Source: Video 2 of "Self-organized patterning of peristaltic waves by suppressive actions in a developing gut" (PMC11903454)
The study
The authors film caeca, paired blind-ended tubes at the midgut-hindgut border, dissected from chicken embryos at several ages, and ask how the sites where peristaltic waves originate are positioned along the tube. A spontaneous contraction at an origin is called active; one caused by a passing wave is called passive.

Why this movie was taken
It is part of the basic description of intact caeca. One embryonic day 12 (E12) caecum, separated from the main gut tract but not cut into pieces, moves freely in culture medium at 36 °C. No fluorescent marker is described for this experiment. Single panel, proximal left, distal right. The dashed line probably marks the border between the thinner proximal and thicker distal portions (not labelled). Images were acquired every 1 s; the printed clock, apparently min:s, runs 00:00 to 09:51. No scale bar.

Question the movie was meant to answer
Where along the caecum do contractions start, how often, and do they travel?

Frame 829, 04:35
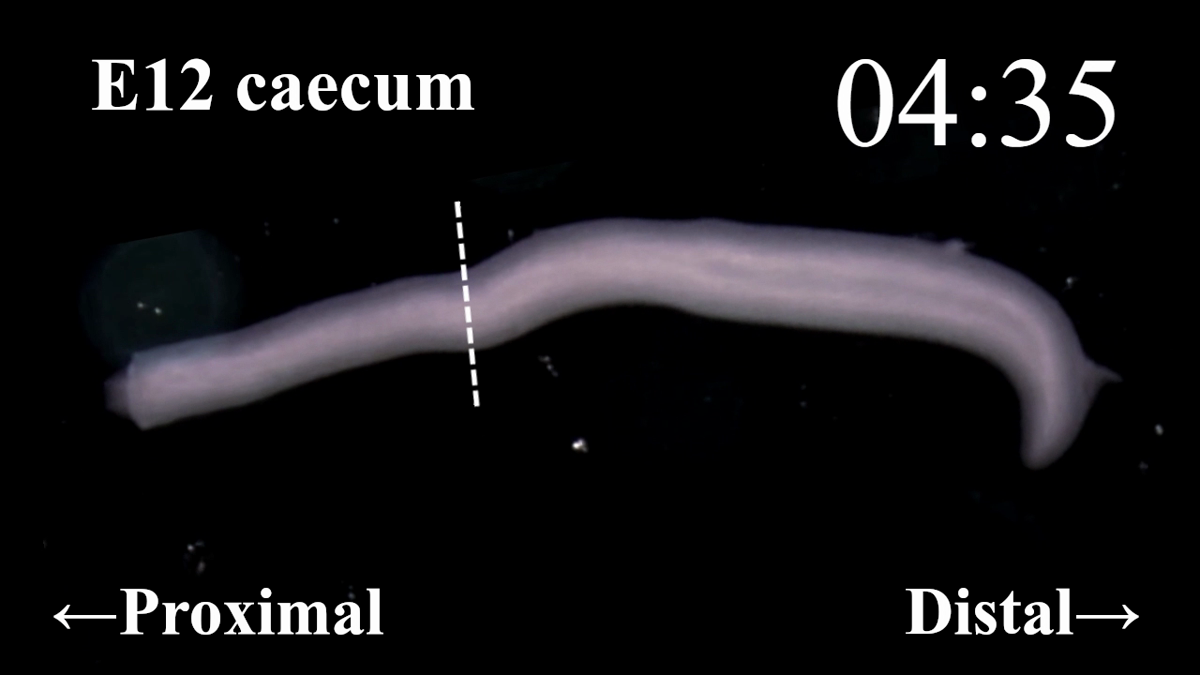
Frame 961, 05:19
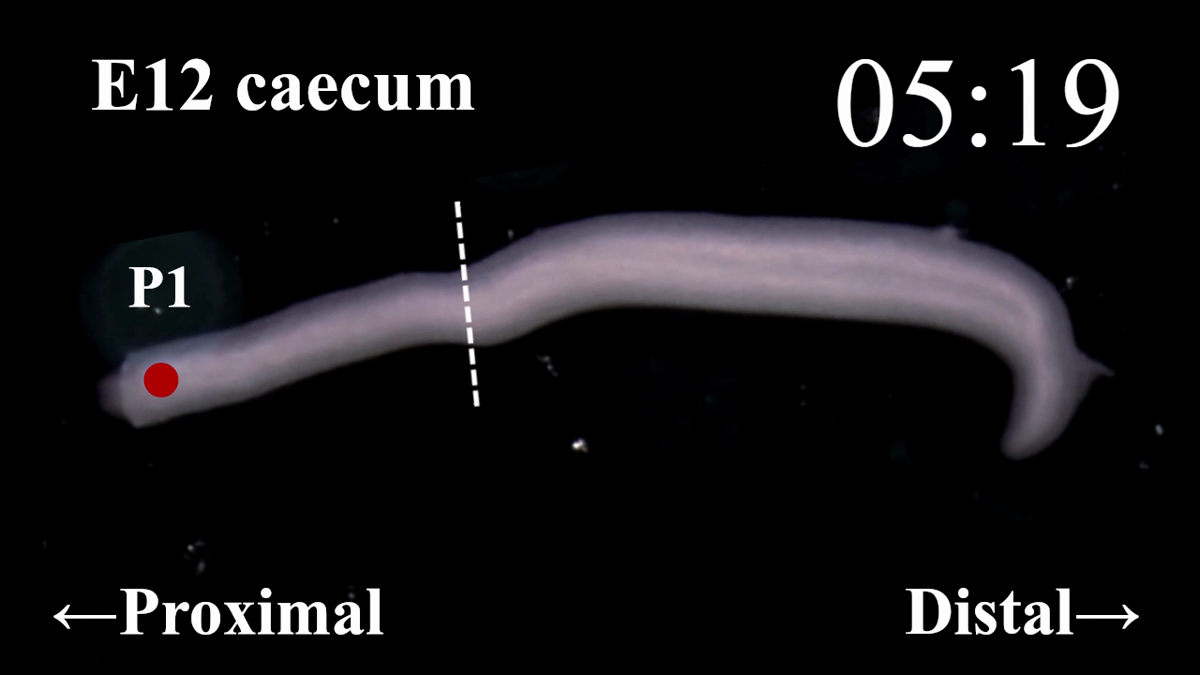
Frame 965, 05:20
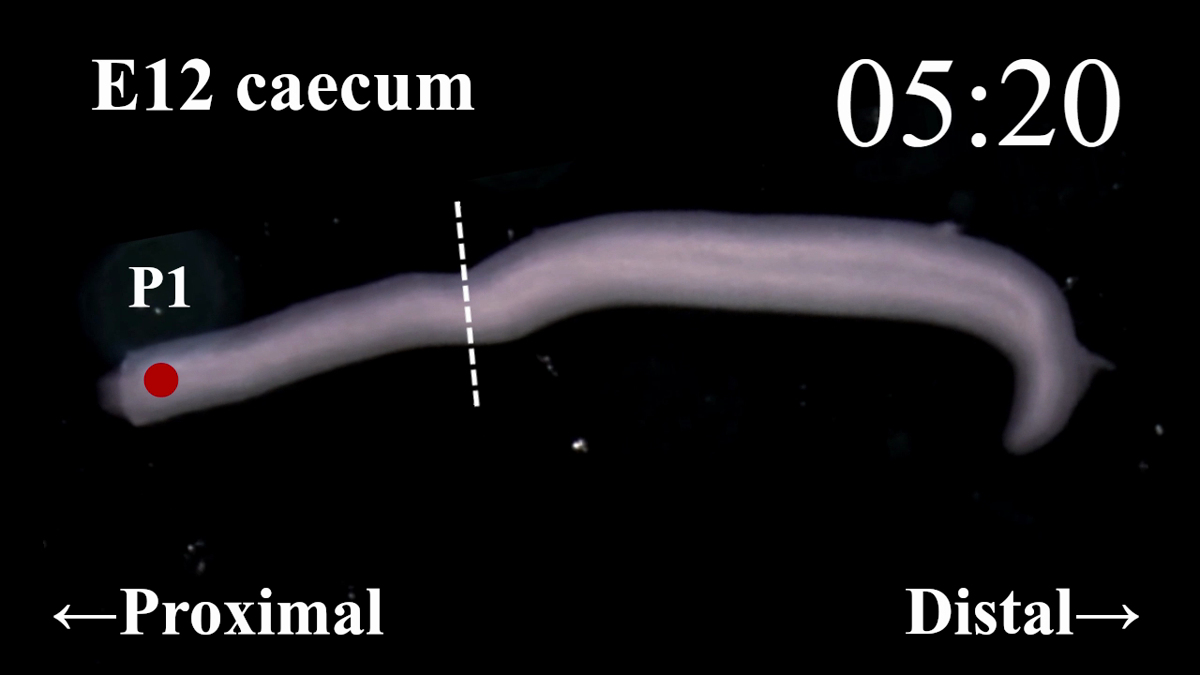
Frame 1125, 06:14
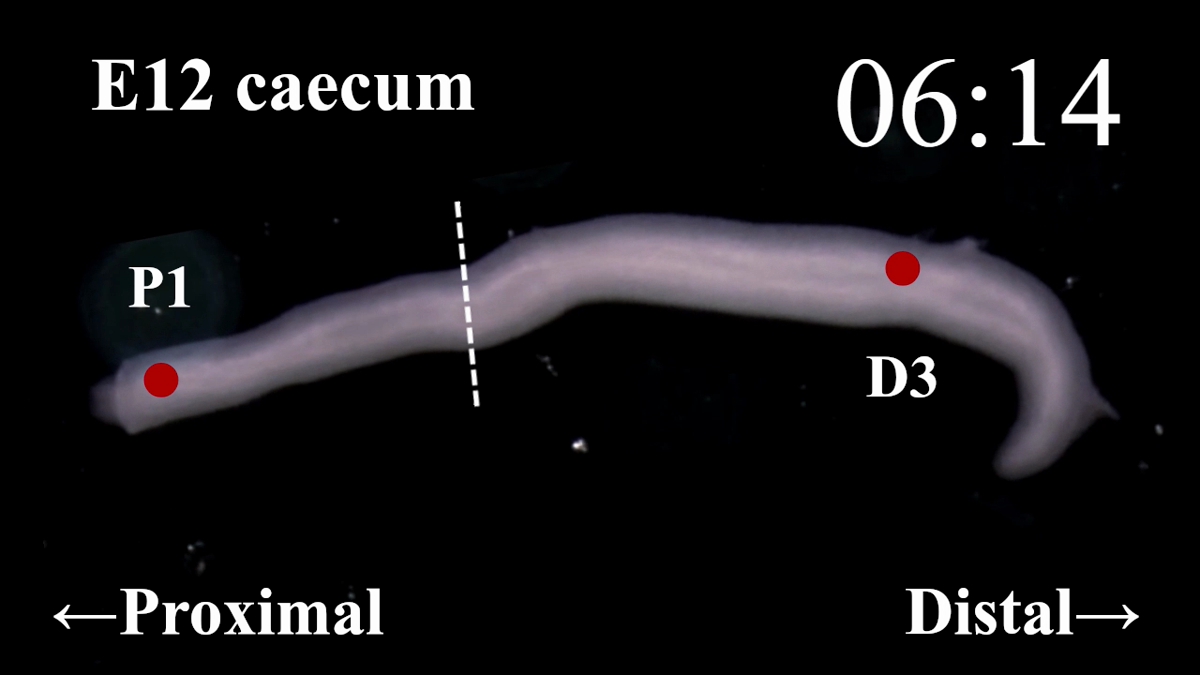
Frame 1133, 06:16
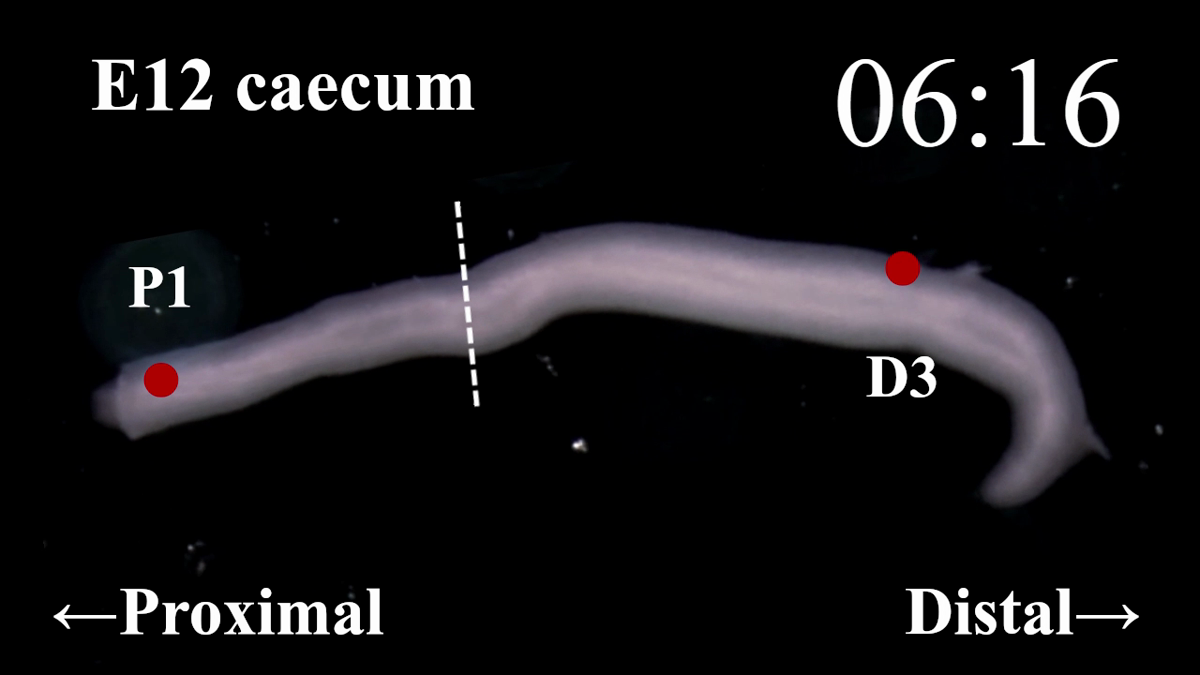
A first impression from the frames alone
The border blocks single waves in both directions, independently of recent activity. Seen: the fifth P1 wave stops just beyond the border at about 05:22-05:24. Nothing opposes it, and it comes 58 s after the previous P1 firing. The third wave crossed after only 34 s, so simple refractoriness is a poor explanation. The proximally running D3 wave then stops just distal to the border at about 06:20-06:22, several seconds before the sixth P1 ring stops on the other side. It may therefore have failed at the border rather than by collision. Other waves cross in both directions, so the block is intermittent. Established: a small excitable source feeding a larger load is prone to conduction failure, but this mainly predicts failure from thin to thick. Block from the thick side would suggest weak coupling or low excitability at the border itself. Inference: the border may act as a gate that sometimes makes the caecum two functional compartments.

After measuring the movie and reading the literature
Gut waves sometimes stop near a width change
In one film of a chick embryo caecum, one contraction wave from each direction died at almost the same spot just beyond the thin-to-thick border, but six of eleven waves crossed it and others died elsewhere, so the border is not shown to be a gate.

A border gate would need lone stops mapped in many E12 caeca, pacing from both sides, and calcium imaging. None could be run here, and the available test, whether waves also stop elsewhere, came out against a border-specific gate.

The first reader's events are real. I unrolled the one E12 caecum along its midline and measured width every second. The fifth P1 ring is full depth past the dashed line, half-gone 36 px beyond it and gone by about 50 px, with nothing coming the other way. About a minute later a ring from D3 runs proximally and dies 32 px beyond the line. The opposing P1 ring was then about a tube width away; it stopped at the line 5-6 s later. A 16-px strip between them never narrowed by more than 1.4%, against 8-11% normally. In the one clear collision, 75 s later, full contraction covered the whole region. A cruder second measure supports wave 5's stop but shows the gap clearly at only one of two thresholds.

Simple recovery time does not explain the two key stops: they met tissue rested for 58-60 s, while others crossed after 36 and 46 s. Two other stops do fit refractoriness, one in the thin part and one at the E10 border, each about 17 s after the previous wave.

The interpretation is weaker. Of 11 arrivals, 6 crossed at full depth; only one strictly lone wave failed, and the sole failure from the thick side had an opposing ring in the tube. Another lone wave died 152 px beyond the line. In the E10 movie 6 of 7 arrivals crossed, though the D-to-P wave lost over half its depth near the line; the P-to-D crossers died in the distal body. The paper's E10 averages show almost no loss of P1 waves from P3 to D1. Two of four abrupt E12 stops lie near the border (uniform chance 0.047, a check, window chosen afterwards); counting strictly lone stops it is one of three, about 26% by chance. "Independently of recent activity" is too strong: wave 6's halt probably reflects the D3 wave just before it (inference).

Speed falls gradually towards the border and the width change is smooth; neither demands a sharp source-load mismatch. I favour intermittent conduction failure in immature muscle, which the paper already reports as waves that vanish, with a possible weak site in this specimen. What is left as new is one example of stops from both sides with an uncontracted strip between. The mechanism is untested: film shows contraction, not excitation, so silent passage into the gap remains possible.

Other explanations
The first two are forms of the 0.25 weak-site reading.
1. Thin-to-thick source-load mismatch. For: w5 fails going into the thick part; waves are rather slow at the border (about 12.6-15 px/s for w1-w5 at arc 240-300, against 18-21 near P1). Against: speed falls gradually and is similar just beyond; width rises smoothly (77 to 91 px over arc 280-500); the D3 wave fails the other way; 5 P-to-D waves crossed. Likelihood 0.08.
2. Local weak site (poor coupling, scar or thin muscle). For: one failure from each side, 4 px apart. Against: 6 full-depth crossings and a full-depth collision there. Likelihood 0.17.
3. Simple refractoriness. Against for w5 and the D3 wave: shorter rests crossed. For the arc 172 stop and the E10 border stop: both about 17 s after a previous wave. Included in the 0.65 as a cause of other stops, not of these two.
4. Ordinary collision at 06:20. Against: each point should be excited by one of the two waves, leaving no gap, and the one later collision left none; w6 also ran at full depth past the predicted meeting point (about arc 258 at 385.5 s, extrapolated). For: an opposing wave was present, so the D3 stop was not strictly unopposed, and excitation without contraction in the gap cannot be excluded. Likelihood 0.08.
5. Overlay, drift or threshold artefact. Against: other waves read at full depth in the same pixels. For: the gap is not clear at the higher threshold of the second measure. Likelihood 0.02.

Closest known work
Nearest: PMC11903454, the source paper (opened): waves vanishing part-way, with mean ranges; same phenomenon, but at E10 and not tied to the border. PMC5319669 (opened, passages): chick gut E5-E9, opposing waves annihilate on meeting; here two rings stop short of each other. PMC9465477 (opened, whole): model with refractory time 10-60 s and annihilation; can cover the stops after about 17 s, and its upper range nearly reaches 58-60 s, but not with shorter rests crossing at the same place. PMC8874353 (opened, passages only): caecal waves go from bidirectional to unidirectional between E8 and E12; its full caecal section and movies were not read, so a mention of block there cannot be excluded. Left as new: one E12 example of near-coincident stops from both sides with an uncontracted strip between two rings. Searches on conduction block, caecal junction and source-load mismatch gave no match in titles or openings.

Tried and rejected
Hidden weak continuation of wave 5: none seen above about 0.2% from arc 348 to 720, while wave 2's 1.3-2.4% ring is detected. Wave 5 triggering the D3 firing: at wave 4's speed it would reach arc 720 at about 346-350 s, whereas D3 contracts at about 357 s, with no intermediate signal. Dashed-line artefact: unlikely, other waves read at full depth there. First Video1 kymograph used a mis-scaled midline and showed false gaps; redone. Video5 kymographs were spoiled by channel walls and the optical fibre and are not used. A last literature search was refused because the calls were used up.

